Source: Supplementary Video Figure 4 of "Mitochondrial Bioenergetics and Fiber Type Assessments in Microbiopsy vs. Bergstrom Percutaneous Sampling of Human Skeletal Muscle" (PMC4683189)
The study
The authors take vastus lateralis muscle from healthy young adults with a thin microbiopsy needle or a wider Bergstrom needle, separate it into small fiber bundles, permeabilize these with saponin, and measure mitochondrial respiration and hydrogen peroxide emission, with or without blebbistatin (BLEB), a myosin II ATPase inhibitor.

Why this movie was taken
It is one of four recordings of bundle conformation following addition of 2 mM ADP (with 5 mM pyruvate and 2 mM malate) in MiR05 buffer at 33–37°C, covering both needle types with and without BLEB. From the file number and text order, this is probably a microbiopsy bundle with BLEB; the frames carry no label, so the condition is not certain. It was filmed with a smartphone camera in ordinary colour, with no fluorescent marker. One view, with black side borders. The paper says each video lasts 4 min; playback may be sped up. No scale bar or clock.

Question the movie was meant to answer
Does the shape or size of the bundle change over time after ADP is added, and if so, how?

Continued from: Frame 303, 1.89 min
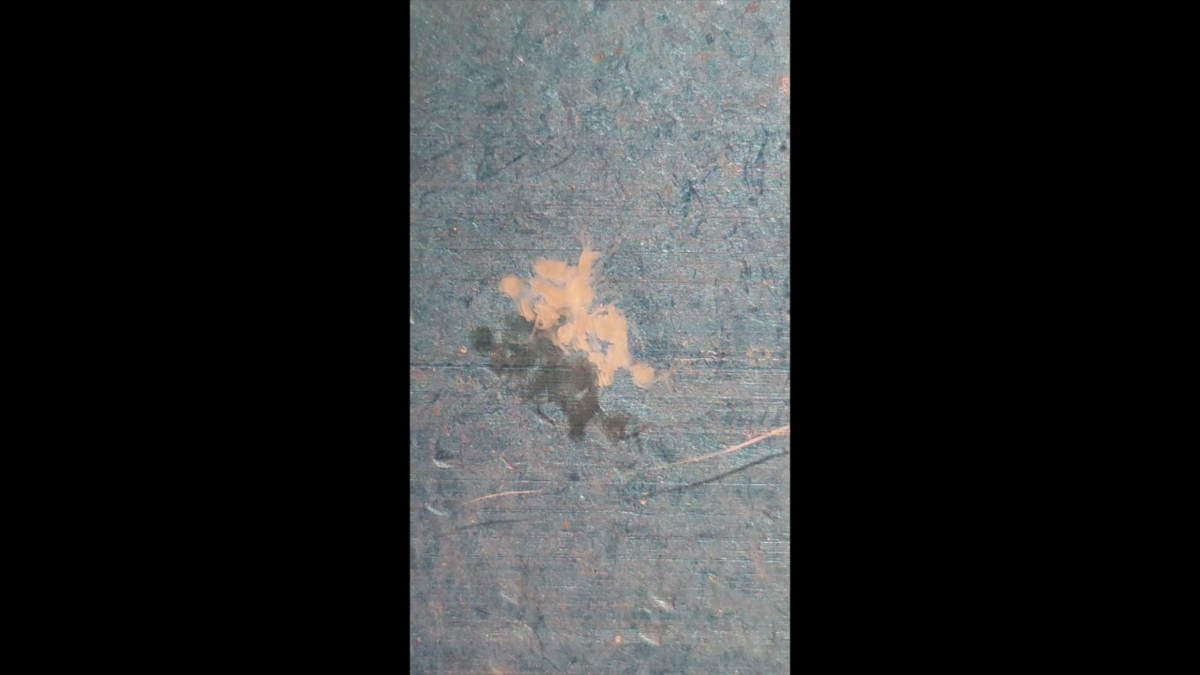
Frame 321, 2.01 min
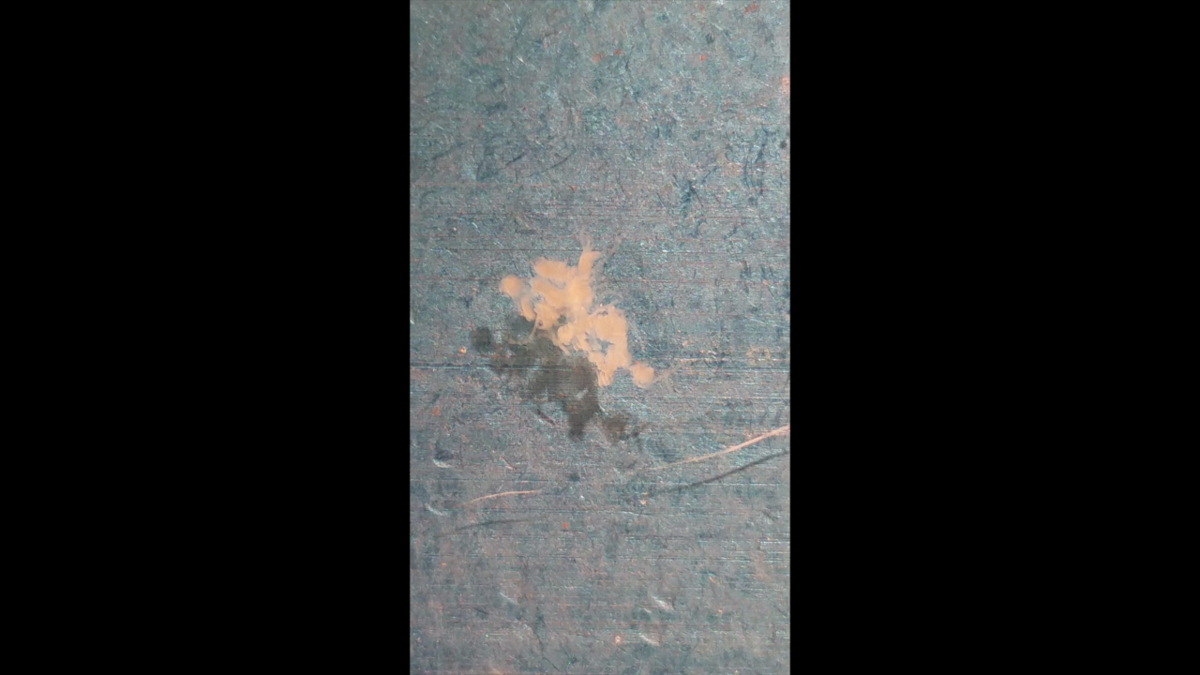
The bundle keeps its conformation over these seven seconds. The lobes and the bundle's overall length stay the same to within measurement noise, as does its shadow. The fine fiber at the upright lobe's tip keeps the lean it gained before 1.9 min and adds at most a few degrees.

The myofibrils are therefore producing no net shortening that can be seen over so short a time, which fits blebbistatin holding most myosin heads off actin. Stillness is not proof of relaxation, though: cross-bridges could balance elastic resistance at a fixed length, or, if local ATP were low, lock onto actin in rigor. Stretching the bundle could tell a compliant relaxed state from a stiff one, but shape alone cannot. Mitochondrial ATP production also remains unseen.

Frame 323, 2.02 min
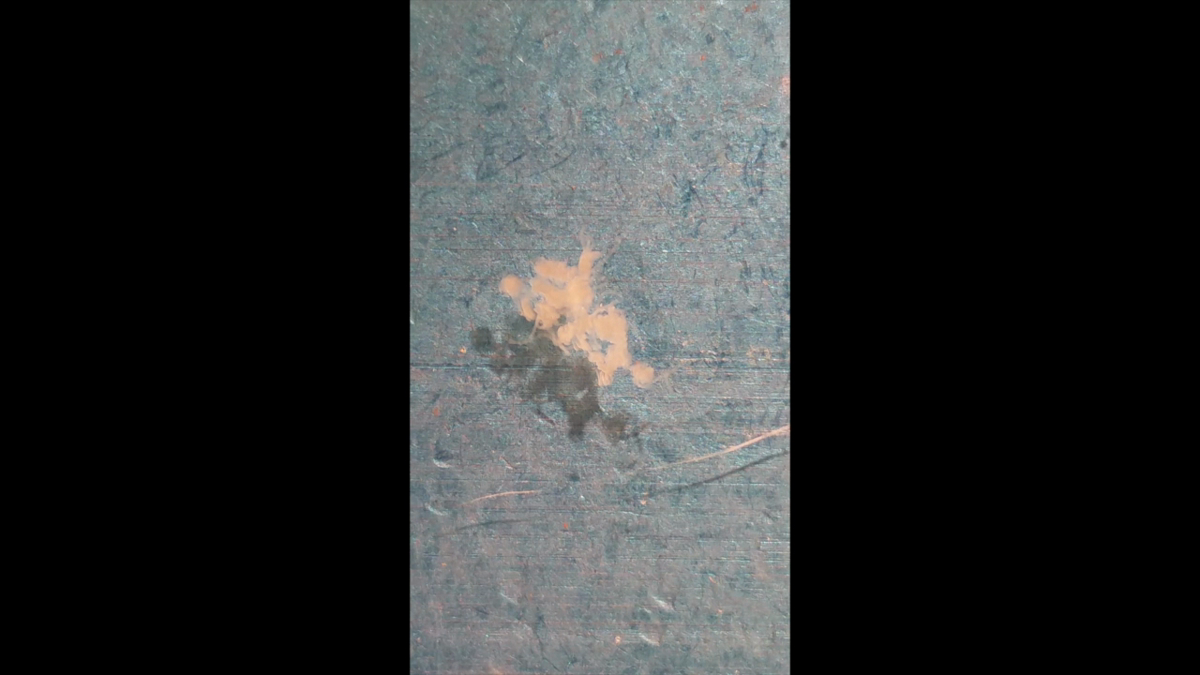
The bundle does not visibly change over this interval of less than a second. The upright lobe, end knob, side tuft and central gap keep their form, the bundle's shadow matches, and the distant strands stay in place. The thin fiber trailing below the side tuft looks less distinct, but this is probably video compression rather than retraction, because the tissue beside it does not move.

The myofibrils therefore show no sudden twitch or release of tension. So brief a step cannot separate blebbistatin-inhibited myosin from cross-bridges holding a steady length or shortening slowly, and mitochondrial use of ADP remains unseen.

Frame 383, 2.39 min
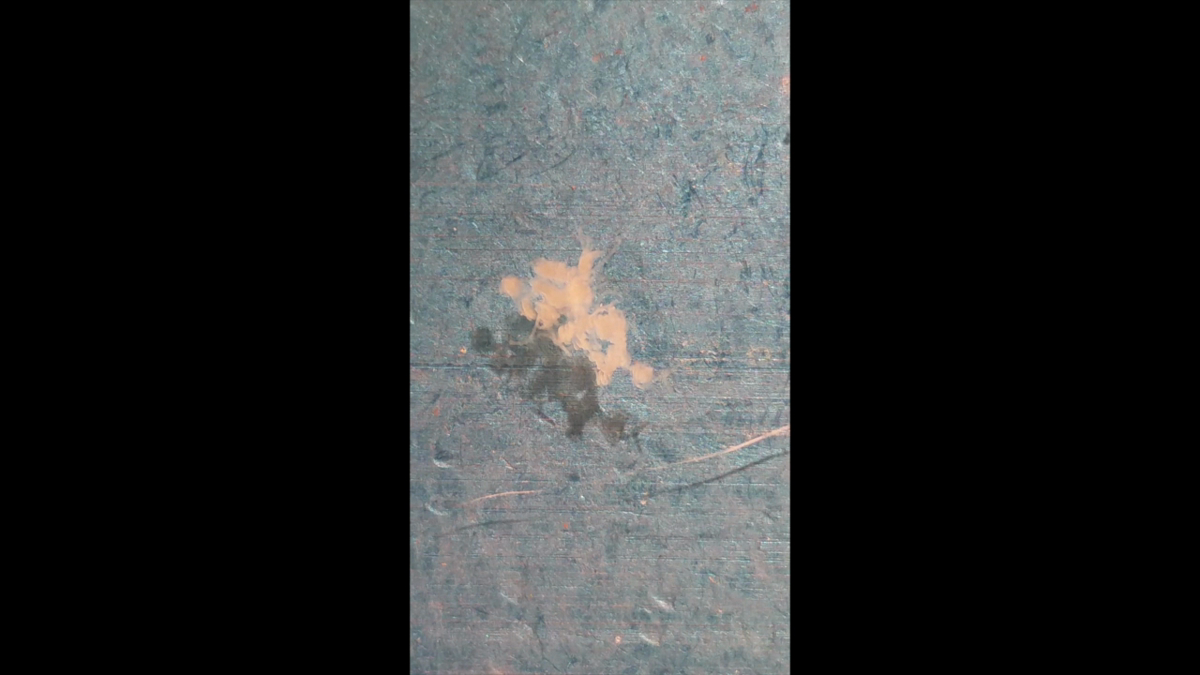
The bundle compacts a little further over these 22 seconds, losing about 3% of its projected area, the clearest loss since the first minute and a half. The end knob begins to draw in its pale rim and becomes about 5% smaller, and the bright opening in the bundle's shadow shrinks from a slit to a small spot, so a second view also shows the mass closing up slightly. A fine strand beside the knob begins to bend: its shadow gains a downward arm. The fine fiber at the upright lobe's tip leans a few degrees more. The side tuft keeps its form and overall length changes by less than 1%.

The lobes have not collapsed together, so the remaining gaps should still let ADP and oxygen reach many fiber surfaces over short distances. So slow and slight a tightening fits myosin that is mostly held off actin by blebbistatin with a few cross-bridges still cycling, but passive folding of soft lobes, or weak force nearly balanced by elastic resistance, could look the same. Diffusion within each lobe and mitochondrial ATP production remain unseen.

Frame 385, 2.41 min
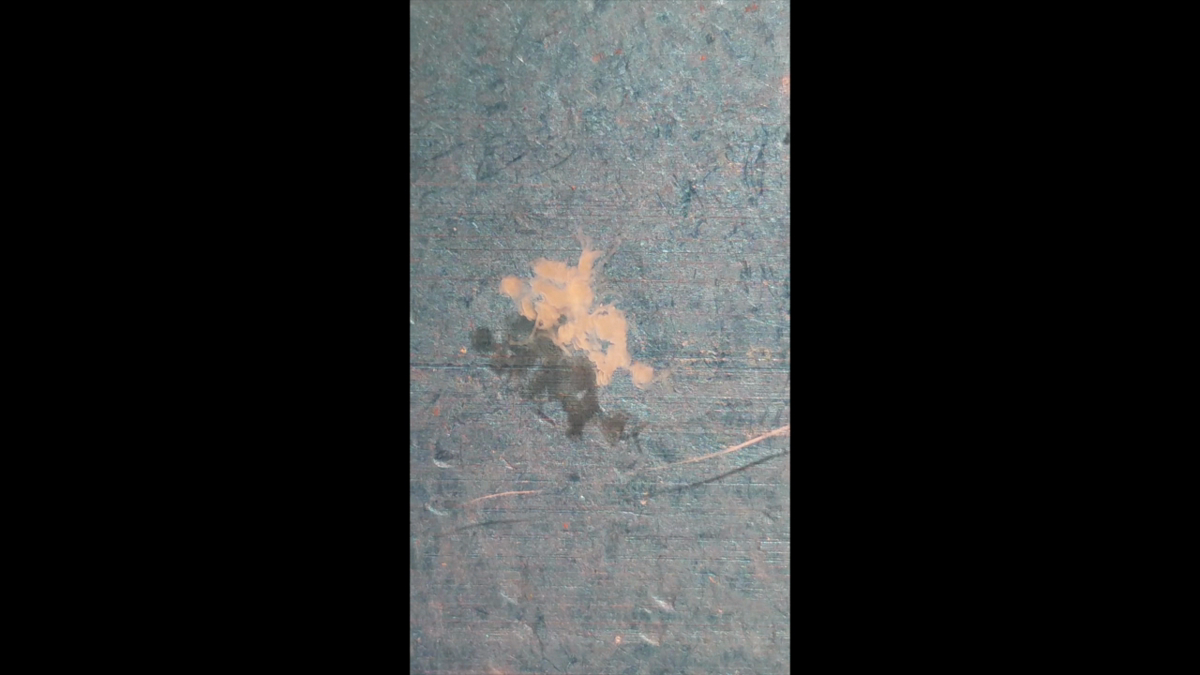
The bundle does not visibly change over this interval of about a second. The upright lobe, end knob, side tuft and central gap keep their shape, the bundle's shadow matches, and the fine free fibers do not bend. The only differences are faint shifts in texture across the empty floor, which come from video compression and not from the muscle, and the distant strands and their shadows also stay in place.

The myofibrils therefore show no twitch or sudden release of tension. A step this short could not reveal shortening even at the early rate, so it adds nothing to the choice between blebbistatin-inhibited myosin and cross-bridges that shorten slowly or hold a steady length against elastic resistance. Mitochondria may still be phosphorylating ADP in any of these cases, unseen here.

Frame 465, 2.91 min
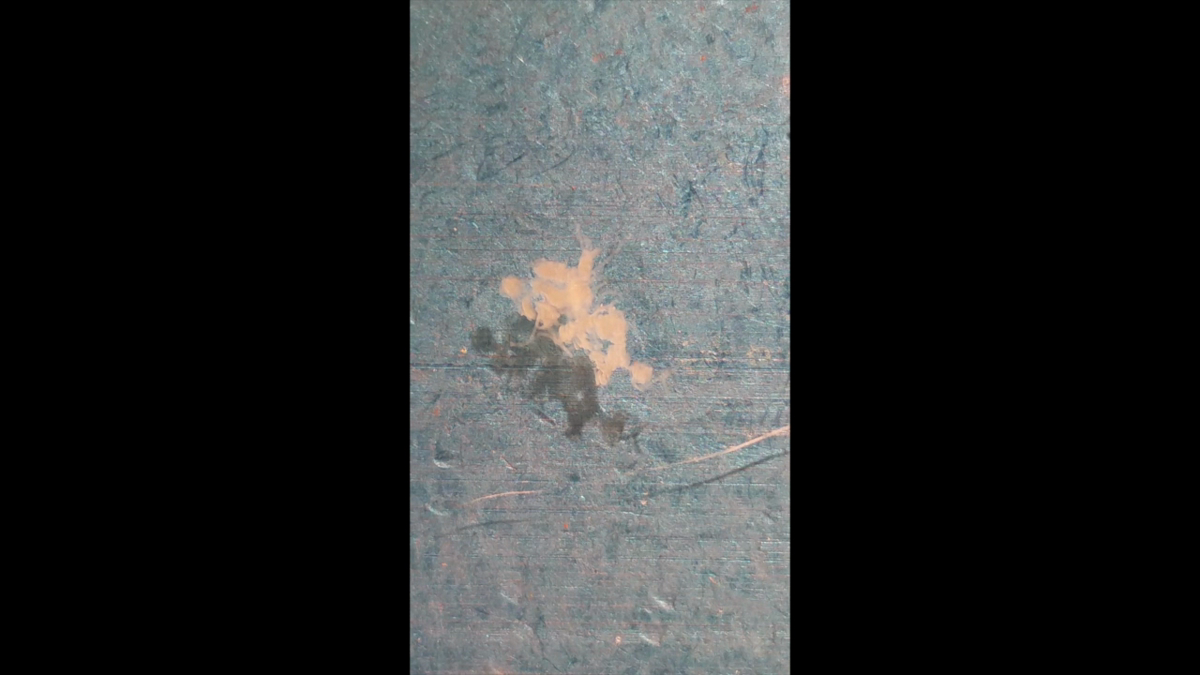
The bundle's slow compaction fades out during these 30 seconds: its projected area falls by only about 1% more, most of it before about 2.6 min, and then holds. The end knob draws in slightly further, and the fine strand beside it finishes bending, so that its shadow ends as a hook. The fine fiber at the upright lobe's tip keeps leaning toward the side tuft, now about 40 degrees from vertical, so its lean since 1.9 min is real and lasting. The upright lobe and side tuft keep their outlines.

The myofibrils thus show a weakening response, not a delayed contraction, almost three minutes after the drop landed. That is informative because mitochondria, and any adenylate kinase retained in the fibers, could have been making ATP from ADP throughout; if cross-bridge cycling had only been waiting for ATP to build up, shortening might be expected to speed up. Its fading fits blebbistatin-inhibited myosin, but low calcium, poor ATP supply or already shortened fibers could also explain it. ATP production itself remains unseen.

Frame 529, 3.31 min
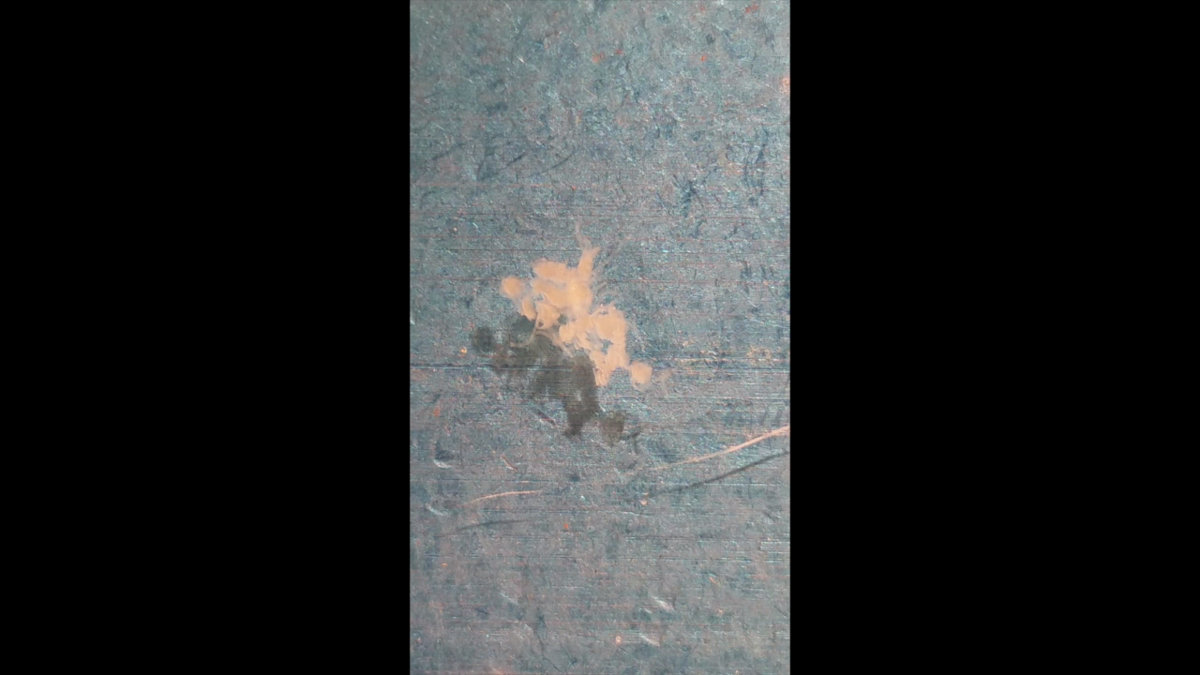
The bundle keeps its conformation over these 24 seconds, so it has now held its size for about 40 seconds. The upright lobe and side tuft keep their outlines, the thin free fibers stay in place, and projected area no longer falls; at most the end knob narrows very slightly. The visible response therefore runs until about 2.5 min: abrupt rearrangement as the drop landed, then a slow compaction of roughly a tenth in projected area, without clear whole-bundle shortening.

The myofibrils still show no delayed contraction. Blebbistatin fits, but the buffer itself may help: MiR05 normally contains 0.5 mM EGTA, which keeps calcium low, and 10 mM phosphate (PMC4760411), which weakens cross-bridge force in skinned fibers generally. The stillness therefore cannot be credited to blebbistatin alone, and cross-bridges holding a fixed length also remain possible. If blebbistatin is present, the lack of late movement gives no sign that room light is inactivating it, a known risk with blue light. Mitochondrial respiration remains unseen.

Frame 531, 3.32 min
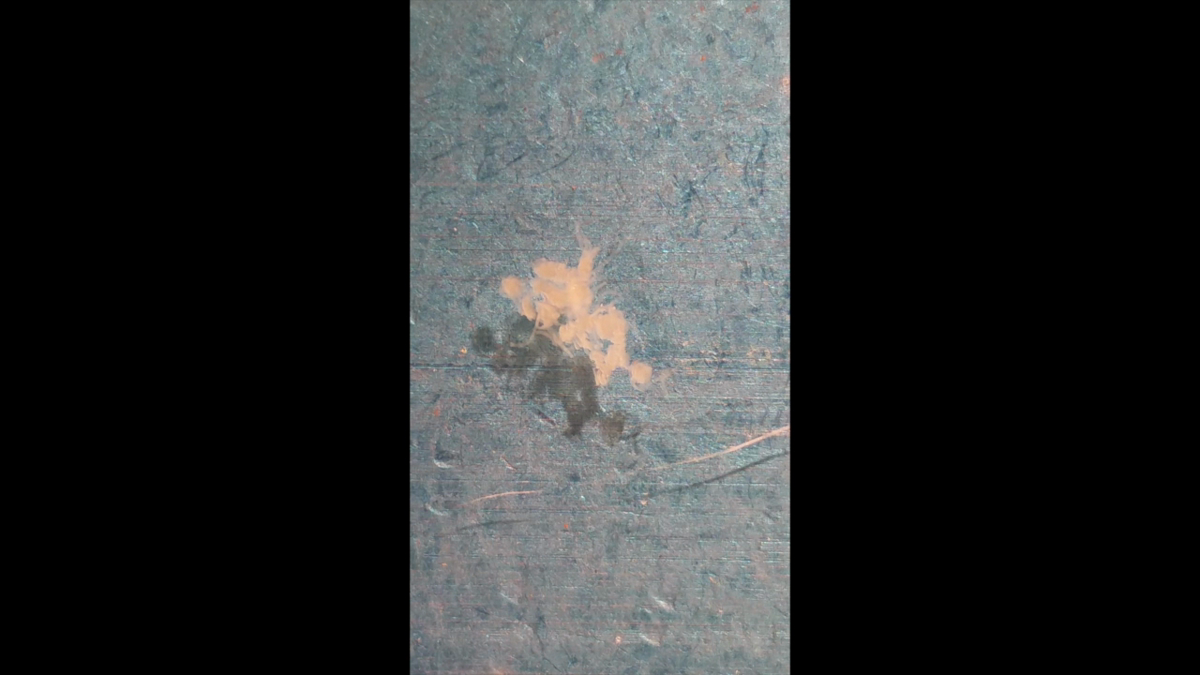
The bundle does not visibly change over this interval of less than a second. The upright lobe, end knob, side tuft and central gap keep their form, the fine free fibers do not bend, and the bundle's shadow matches. The distant strands and their shadows also stay where they were; they only look slightly crisper, which is video compression rather than any change in the strands.

The myofibrils therefore show no twitch or sudden release of tension, and the plateau simply continues. So short a step could not reveal slow shortening, so it leaves open whether myosin is held off actin by blebbistatin, kept weak by low calcium and phosphate in the buffer, or holding a fixed length with some cross-bridges attached. Mitochondria may still be phosphorylating ADP in any of these states, unseen here.

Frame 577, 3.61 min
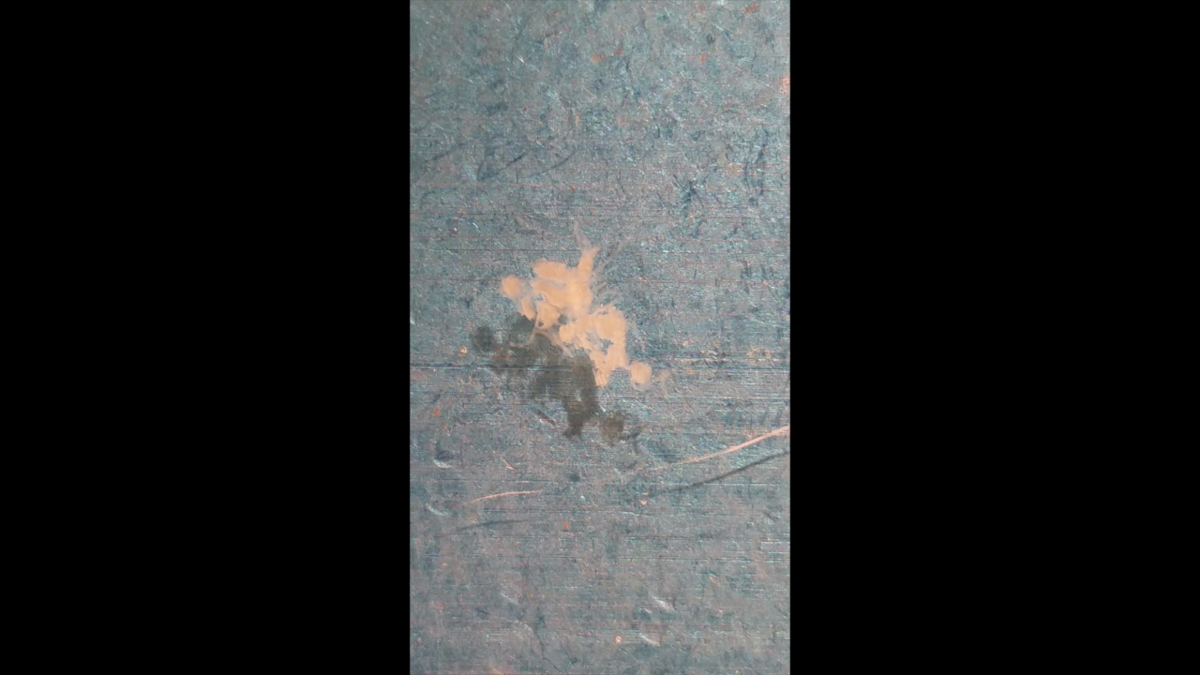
The bundle keeps its conformation for another 17 seconds, so its plateau has now lasted about a minute. The upright lobe, side tuft and central gap keep their outlines, the bundle's shadow matches, and the fine free fibers show little movement beyond frame-to-frame noise.

The bundle also shows no late swelling or fraying. Skinned fibers generally swell somewhat because the myofilament lattice is no longer held in by an intact sarcolemma, but any such change here either happened before filming or is too small for this view. No pieces visibly detach, so the connections between lobes remain mechanically intact. The myofibrils thus produce no detectable net shortening, as expected if blebbistatin is acting, though low calcium, phosphate or force balanced at fixed length remain alternatives. Mitochondrial respiration is still unseen.

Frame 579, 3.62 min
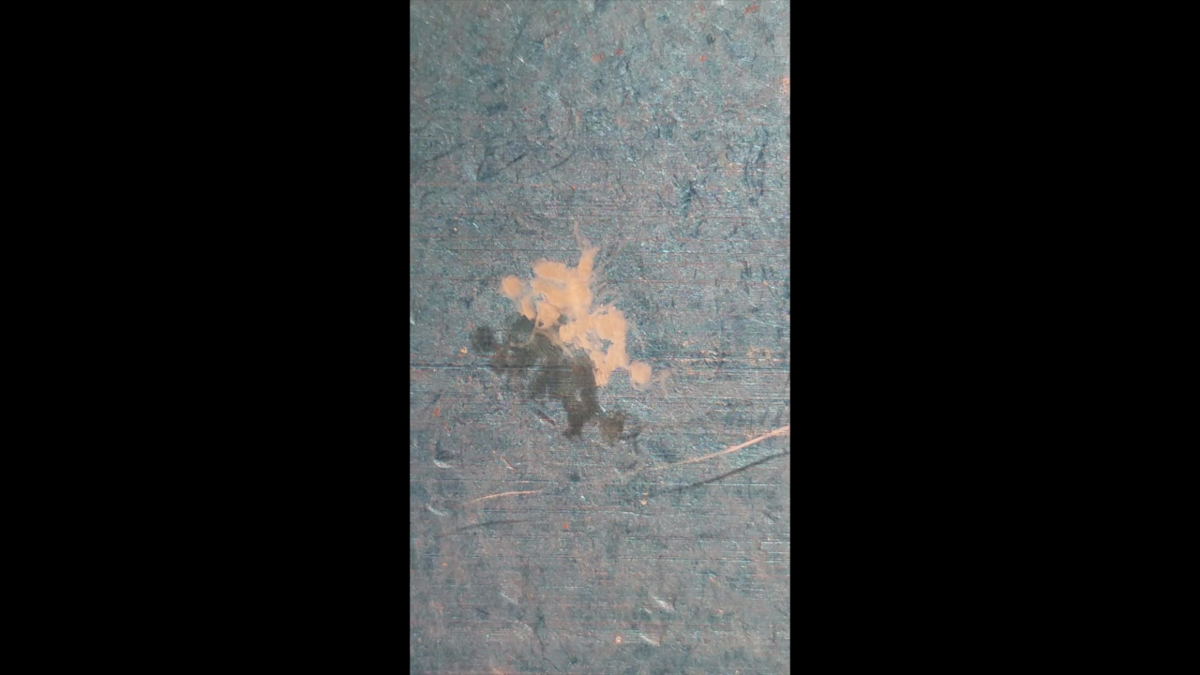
The bundle does not visibly change over this interval of less than a second. The upright lobe and its fine tip fiber, the end knob, the side tuft and the central gap keep their form and position, the bundle's shadow matches, and the distant strands stay in place. The floor texture alone looks slightly crisper, which is video compression and says nothing about the muscle.

The myofibrils therefore show no twitch or sudden release of tension, and the plateau of about a minute simply continues. A step this short could not reveal slow shortening, so it does not help decide whether blebbistatin, low calcium and phosphate, or force balanced at a fixed length keeps the bundle still. Mitochondria may still be phosphorylating ADP, unseen here.

